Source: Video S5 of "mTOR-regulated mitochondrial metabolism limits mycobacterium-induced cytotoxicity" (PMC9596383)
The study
The authors use zebrafish larvae and the human THP-1 macrophage line, infected with Mycobacterium marinum (Mm), to test how the host kinase mTOR and the bacterial secretion system ESX-1 affect infected macrophages.

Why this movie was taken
It compares THP-1 macrophages treated with torin1 (an mTOR inhibitor) or DMSO (vehicle), and infected with wild-type Mm or Mm lacking ESX-1 (ΔESX-1). Imaging starts 1 day after infection (about 1 bacterium per cell), by confocal time-lapse at 33°C for about 4 h. Magenta: Mm (tdTomato). Green: Sytox Green, a nucleic acid dye in the medium that cannot cross an intact cell membrane, so it labels cells whose membrane has become permeable. Grey: cell outlines, apparently transmitted light. Arrows, if present, mark cells chosen by the authors. The first and last frames show single, different fields, so conditions probably play one after another and the clock may restart; their order is not known from these frames. Clock in h:min:s; scale bar 100 µm.

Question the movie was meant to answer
Does Sytox Green labelling of infected and uninfected macrophages differ with drug treatment and bacterial strain?

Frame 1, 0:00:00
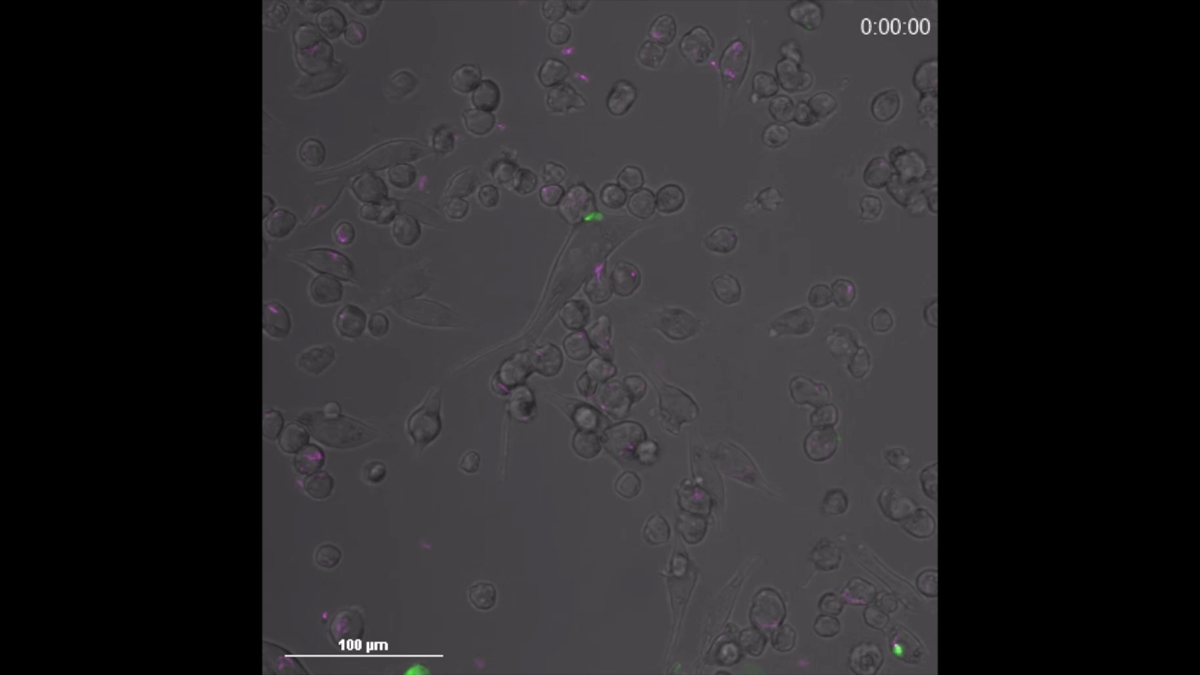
THP-1 macrophages engulf *M. marinum* into phagosomes, where the bacteria can be contained or can survive and grow. From other work, the ESX-1 secretion system helps mycobacteria damage the phagosome membrane and can promote host cell death. mTOR kinase matches the macrophage's growth, protein synthesis and metabolism to its nutrients and restrains autophagy, so torin1 could either help the cell clear bacteria or leave it less able to withstand them. Crossing drug with bacterial strain asks whether mTOR inhibition alters macrophage survival, and whether any effect needs ESX-1. Sytox Green reports the endpoint: once the plasma membrane fails, the dye enters and binds nucleic acid.

One day into infection, most macrophages here still exclude the dye, whether or not they visibly carry bacteria. Many are rounded and clustered, while others are spread or spindle-shaped, so rounding alone does not mark death. Infection is uneven: tdTomato rods and small clumps lie in a minority of cells, and a few seem to lie outside cells. Strong Sytox labelling is limited to a few sites, including a compact spot in an elongated cell and a patch beside an infected cell, which could be a dying cell or released DNA. This field's treatment and strain cannot be identified, so this is only its baseline.

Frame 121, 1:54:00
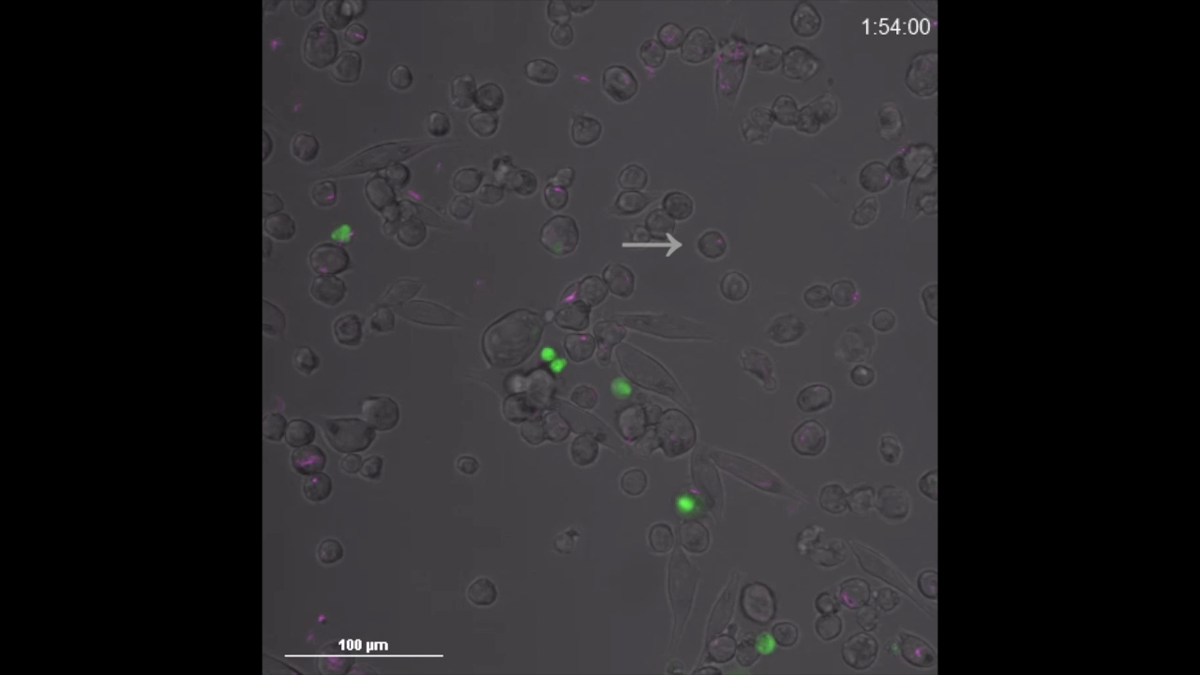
Individual macrophages are rupturing one at a time while most neighbours stay intact, and most of those that fail carried bacteria. The field is now identified as DMSO with wild-type Mm, so this is death with mTOR active and ESX-1 present. Of five cells that die by 1:54, four held tdTomato bacteria beforehand, including all three marked ones. The order is the same each time: the cell loses its outline and drops its bacteria, then Sytox labels the nucleus within about 6–12 min. The small rounded cell collapses between 0:30 and 0:42 and labels by 0:48, with bacteria at its edge; another marked cell collapses by 1:06 and labels from 1:12. The two compact bodies in the central cluster come from one infected cell, so labelled sites are not always separate deaths. This fits lytic death exposing nuclear DNA, possibly promoted by ESX-1 damage, though one condition cannot show that. The fifth cell shows no clear bacteria.

The large central macrophage retracts its processes yet excludes dye. As it parts from an infected neighbour, the early Sytox patch between them stretches and splits, so it was extracellular DNA or debris stuck to both. The early spot in the elongated infected cell ends up at that cell's edge and fades, so it was probably attached or engulfed debris. The newly arrowed cell, with faint bacterial signal, is still dye-negative.

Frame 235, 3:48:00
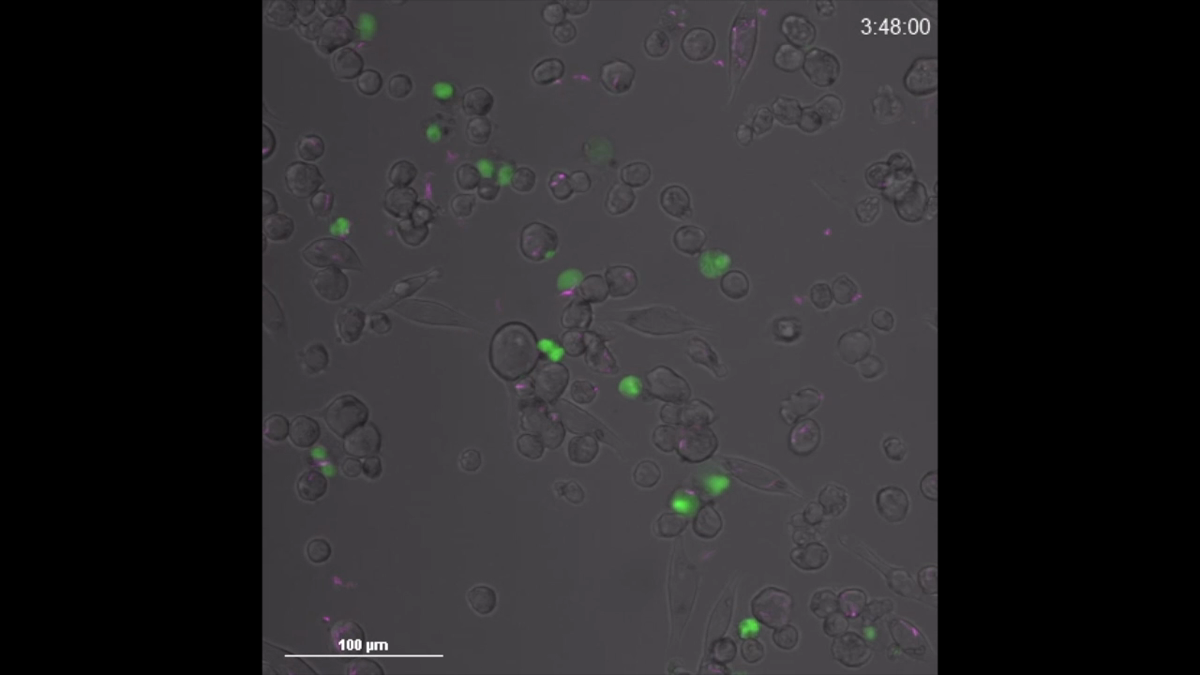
Macrophage death continues in the DMSO, wild-type Mm field and becomes more frequent: about nine more cells fail, against five before 1:54, and labelled sites rise from about five to roughly fifteen, although most cells, including many infected ones, still exclude Sytox. The first arrowed cell loses its outline at 2:00 and labels by 2:06. An intact neighbour then stretches out to touch the remains, which spread into a lobed patch, as expected if chromatin is swelling or being pulled. The next arrowed cell carries a conspicuous tdTomato clump, stays intact through 3:00 and labels from 3:06 to 3:12. A heavily infected macrophage in the left cluster is intact at 3:30, collapses by 3:36 and labels as two bodies at 3:42, probably two nuclei or lobes of one. Each thus holds its bacteria for hours, then fails within about 12 min.

Bacteria remain beside these two later corpses, so death has not visibly eliminated them and has probably exposed them to neighbours. Five of the nine dying cells, including three in the upper-left clusters, show no clear bacteria, so bystander death or out-of-focus bacteria are both possible. The large central macrophage rounds up completely yet excludes dye, so it is still membrane-intact.

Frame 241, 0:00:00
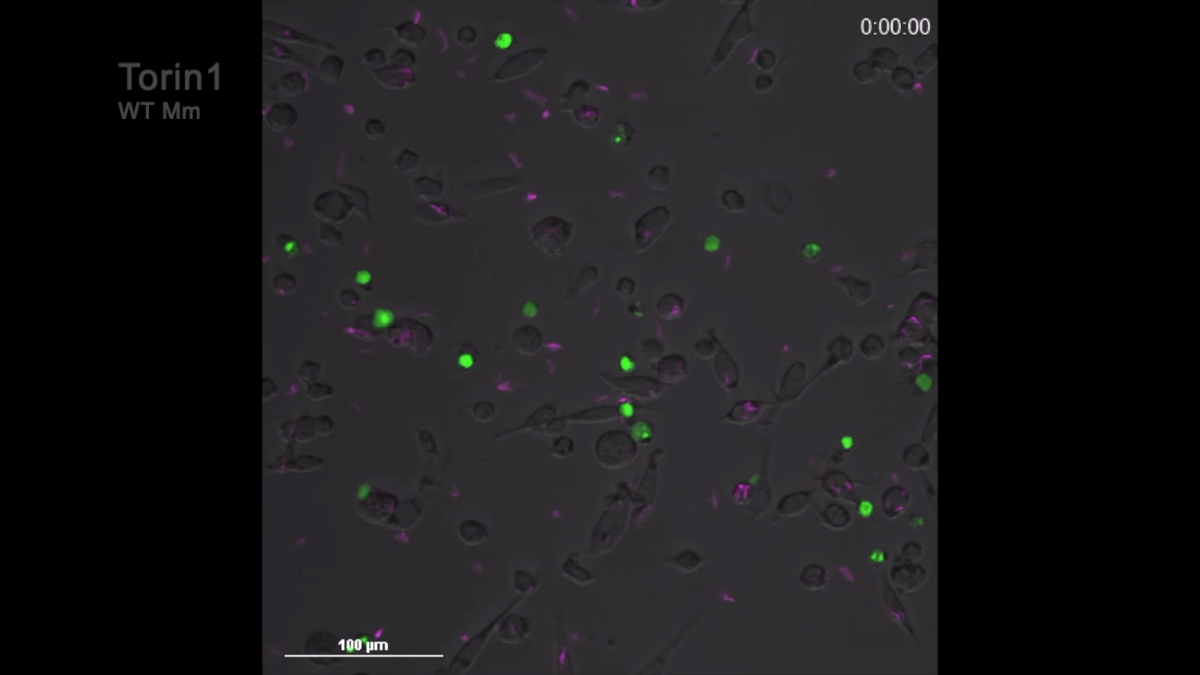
This is a new field, WT Mm with mTOR inhibited by torin1, so the difference from the last frame is between conditions and not a change over time. These macrophages have already lost more cells before imaging begins: about twenty sites carry Sytox, against a few at the DMSO start. Most are compact bodies smaller than intact cells, probably shrunken nuclei of cells that died earlier, and a few are speckled, as if the DNA is breaking up.

Many tdTomato rods and clumps lie between cells, more than in the DMSO field, as expected if dying macrophages have released them, though bacteria never engulfed would look the same. The surviving cells look smaller and less clustered, which fits reduced growth without mTOR plus cell loss. Several heavily infected macrophages still exclude dye, including a bacteria-laden cell beside a labelled corpse. Torin1 therefore probably sensitises macrophages to infection, but this single field cannot separate that from drug toxicity or show dependence on ESX-1.

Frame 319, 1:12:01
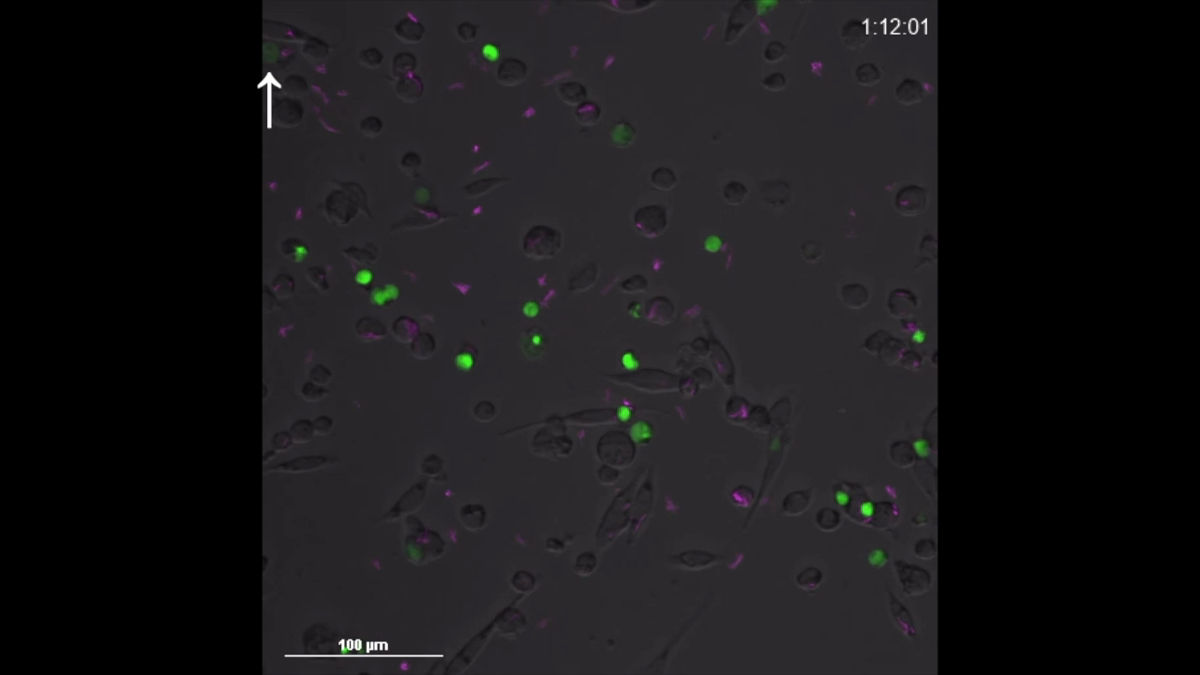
Torin1-treated, WT Mm-infected macrophages keep dying one by one, but total labelling rises only slightly above twenty sites because new deaths are partly offset by older corpses fading. In the arrowed cluster at the field edge, a compact labelled body appears by 0:24, beside tdTomato bacteria that stay with it. A central rounded cell without clear bacteria turns rough and granular at 0:12, as a small bright spot appears inside it, probably condensed nuclear material, and its body then fills faintly with dye. The newly arrowed cell is an infected, spindle-shaped macrophage: it loses its outline by 1:06 and begins to label at 1:12, with its bacteria alongside. One more cell, without clear bacteria, fails at the same time.

One speckled corpse loses nearly all its signal by 0:42 while its outline remains, probably through DNA breakdown or dispersal, so counts at any one time underestimate cumulative death.

Survivors also collect the dead: an infected, dye-excluding macrophage extends a process to a corpse and draws it about 35 µm to its own body, where a second corpse already sits. This is capture, though engulfment is unproven, and it could carry bacteria between cells. About four new deaths suggest a rate similar to early DMSO.

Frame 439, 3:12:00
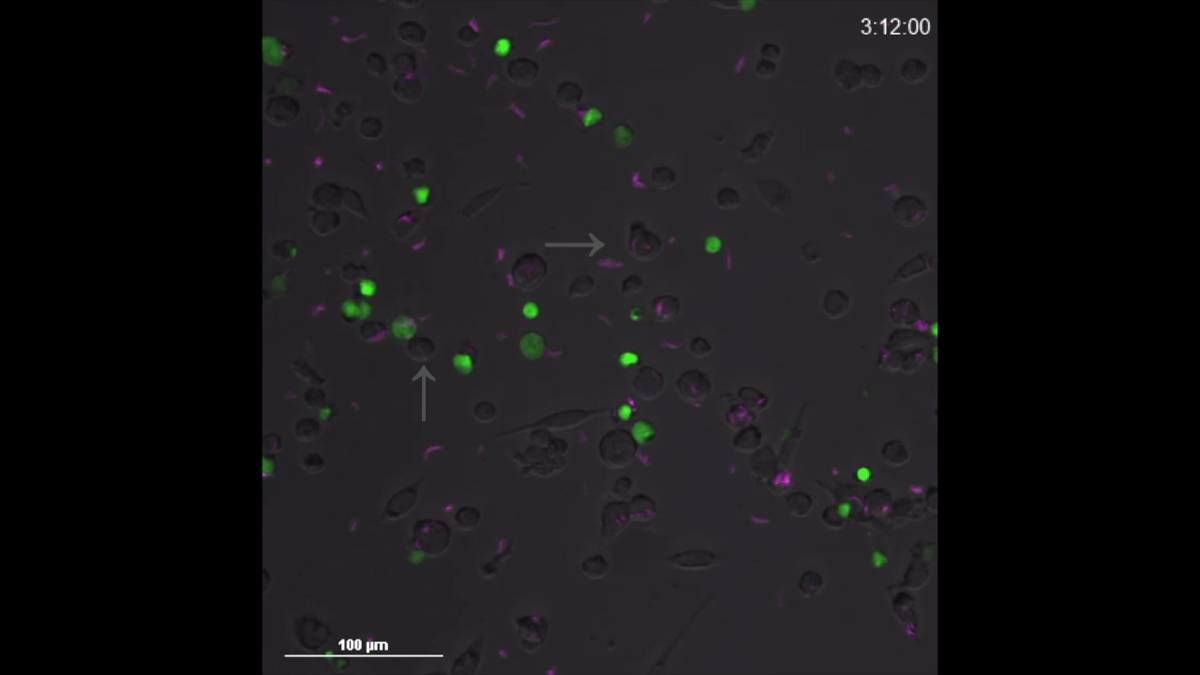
Torin1-treated, WT Mm-infected macrophages keep losing membrane integrity, with visibly infected cells prominent among those failing. In a trio of neighbours, a bacteria-laden macrophage has already shrunk and lost its outline by 1:30–1:36; it takes up Sytox in patches from 1:42 to 1:48 and is labelled across most of its body by 2:12. Another infected cell, near the trio's other side of the field, is intact at 1:30, collapses by 1:36–1:42 and labels from 1:48. Both keep tdTomato bacteria within or beside the corpse, so death has not visibly eliminated them. Collapse precedes labelling here as it did with DMSO, so torin1 has not visibly changed how the cells fail. Labelled sites rise to the mid-twenties or slightly more, while another speckled corpse breaks into fragments and fades.

Dye then spreads and brightens over tens of minutes, consistent with nuclear swelling and chromatin dispersal after rupture. In the central ghost, the bright spot I called condensed nuclear material dims by 1:48 and is gone by 2:12 as the whole body fills, so it was either nuclear material that dispersed or attached debris.

Both newly arrowed macrophages, each carrying bacteria, still exclude dye, including the dead cell's direct neighbour, so contact with a corpse has not yet killed it.

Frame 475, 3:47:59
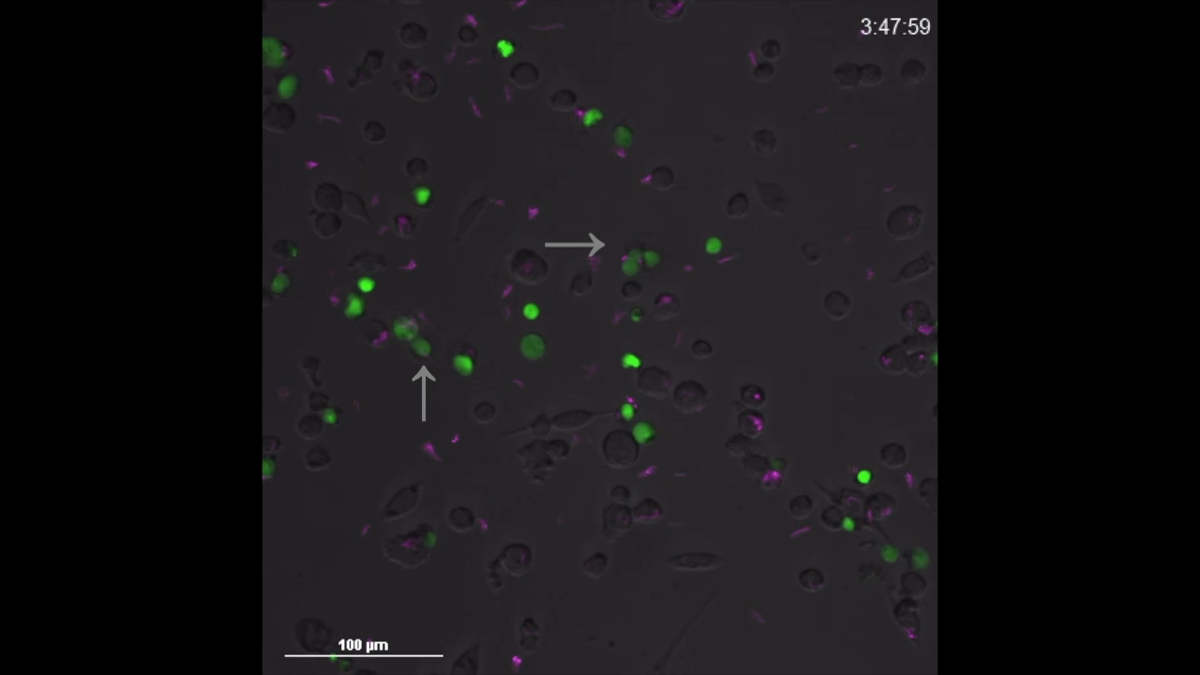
Both macrophages marked as intact at 3:12 now rupture, so deaths continue in the torin1, WT Mm field. The corpse's neighbour, which holds a single tdTomato rod, loses its sharp outline by 3:18, takes up faint Sytox at 3:24 and is plainly labelled by 3:30. Contact had therefore not spared it, but it was also infected, so one case cannot show that the corpse caused its death.

The other cell, blebbed and carrying tdTomato bacteria, stays impermeable through 3:24, then collapses by 3:30. Dye appears only from 3:36 and resolves into about three separate bodies, probably a lobed or fragmented nucleus, or several nuclei. Collapse before nuclear staining fits lytic rupture, and bacteria remain around the remains.

A large infected macrophage still carries the labelled body that has been at its surface since 0:00. It keeps hold of it while moving and changing shape, and by 3:36 the body overlaps the cell, consistent with attempted corpse uptake.

Labelled sites reach nearly thirty, about twice the DMSO endpoint. About thirteen cells were seen to die over the whole recording, however, against about fourteen with DMSO, so much of torin1's excess predates imaging, although this field holds somewhat fewer cells and fading corpses hide some deaths.

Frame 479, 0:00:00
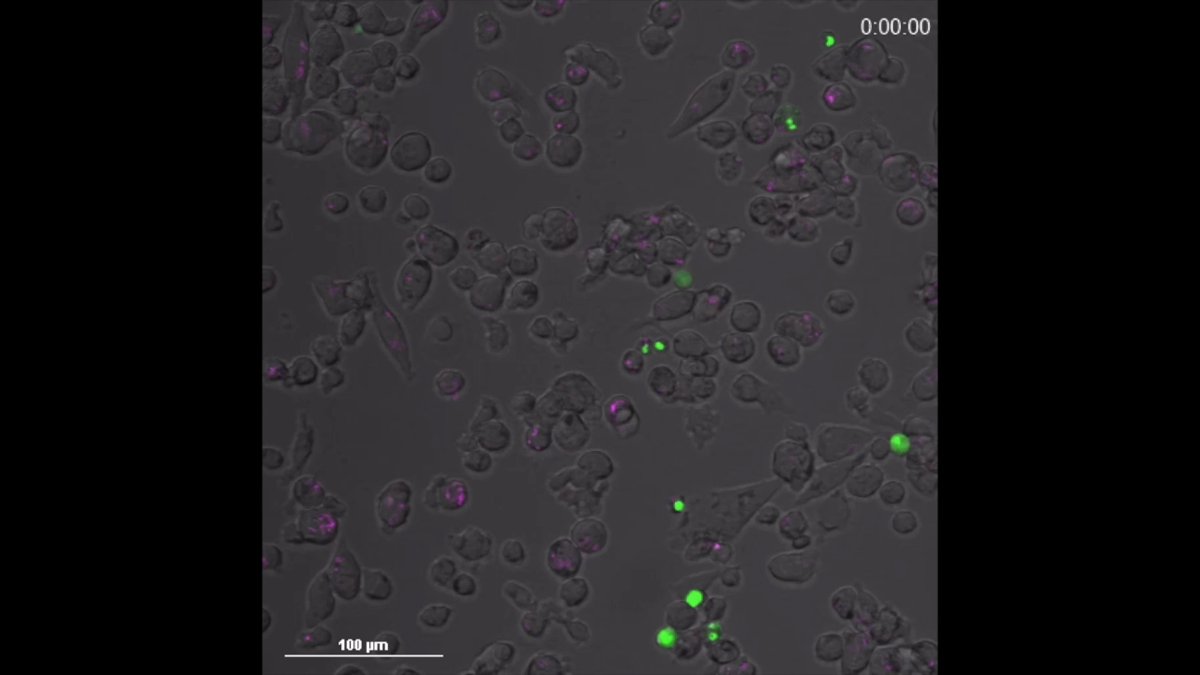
Macrophages in this new field are mostly alive, so the drop in death is a difference between conditions, not recovery. No label is visible yet, but both wild-type Mm conditions have been shown, so this is probably a ΔESX-1 field. The crowded, large, partly spread cells look more like the DMSO population than the torin1 one, though that cannot settle the drug.

Only about nine sites carry Sytox among well over a hundred cells, against about twenty in a much sparser field at the torin1, wild-type start. Several are pinpoint pairs or speckles, probably fragments of older corpses.

Infection is nonetheless widespread: many dye-excluding macrophages hold tdTomato bacteria, mostly as small spots inside cells, with few lying between them. Bacteria lacking ESX-1 would be expected to stay confined in phagosomes and spare their hosts, but the phagosome membrane is not labelled here. Low death at this baseline fits that idea; the DMSO, wild-type field also began low, so the coming hours are the real test.

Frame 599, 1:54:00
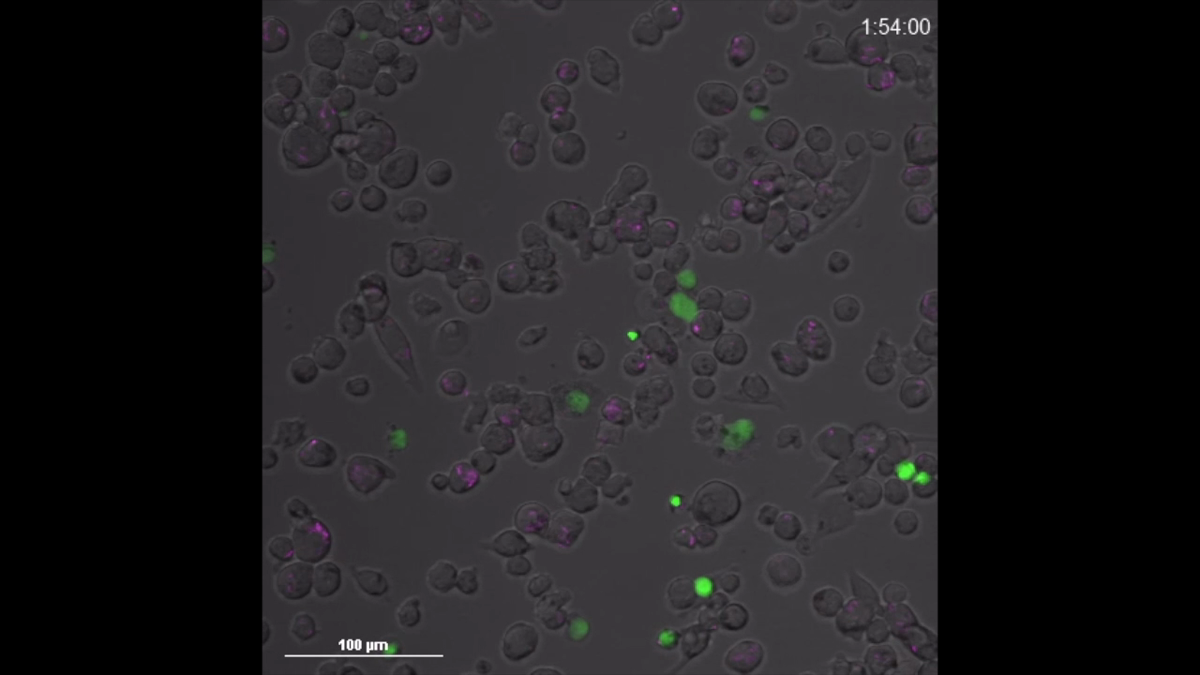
Macrophages still die without ESX-1, but the cells failing here mostly carry no obvious bacteria. The field is now identified as DMSO with ΔESX-1 Mm, confirming the strain guess. About eight cells fail and labelled sites rise from about nine to fifteen, even as some early speckles and fragments fade. That is no lower than DMSO with wild-type Mm at this time, although this field is crowded, so low baseline labelling was weak evidence of protection.

One cell beside an infected neighbour loses its outline at 0:12 and lights up by 0:18, and several more label dimly between 1:12 and 1:30. A large rounded macrophage, sharply outlined at 0:54, is flattened and rough by 1:12 and takes up Sytox from 1:18, so collapse again precedes nuclear staining. These two show at most faint tdTomato specks, and others show none. Background or bystander death is likely, but out-of-focus bacteria remain possible.

Many visibly infected macrophages, including the spindle-shaped one, keep excluding dye, consistent with better-tolerated infection. The large spread macrophage rounds up by 1:24, with a bright corpse nearby, yet stays impermeable.

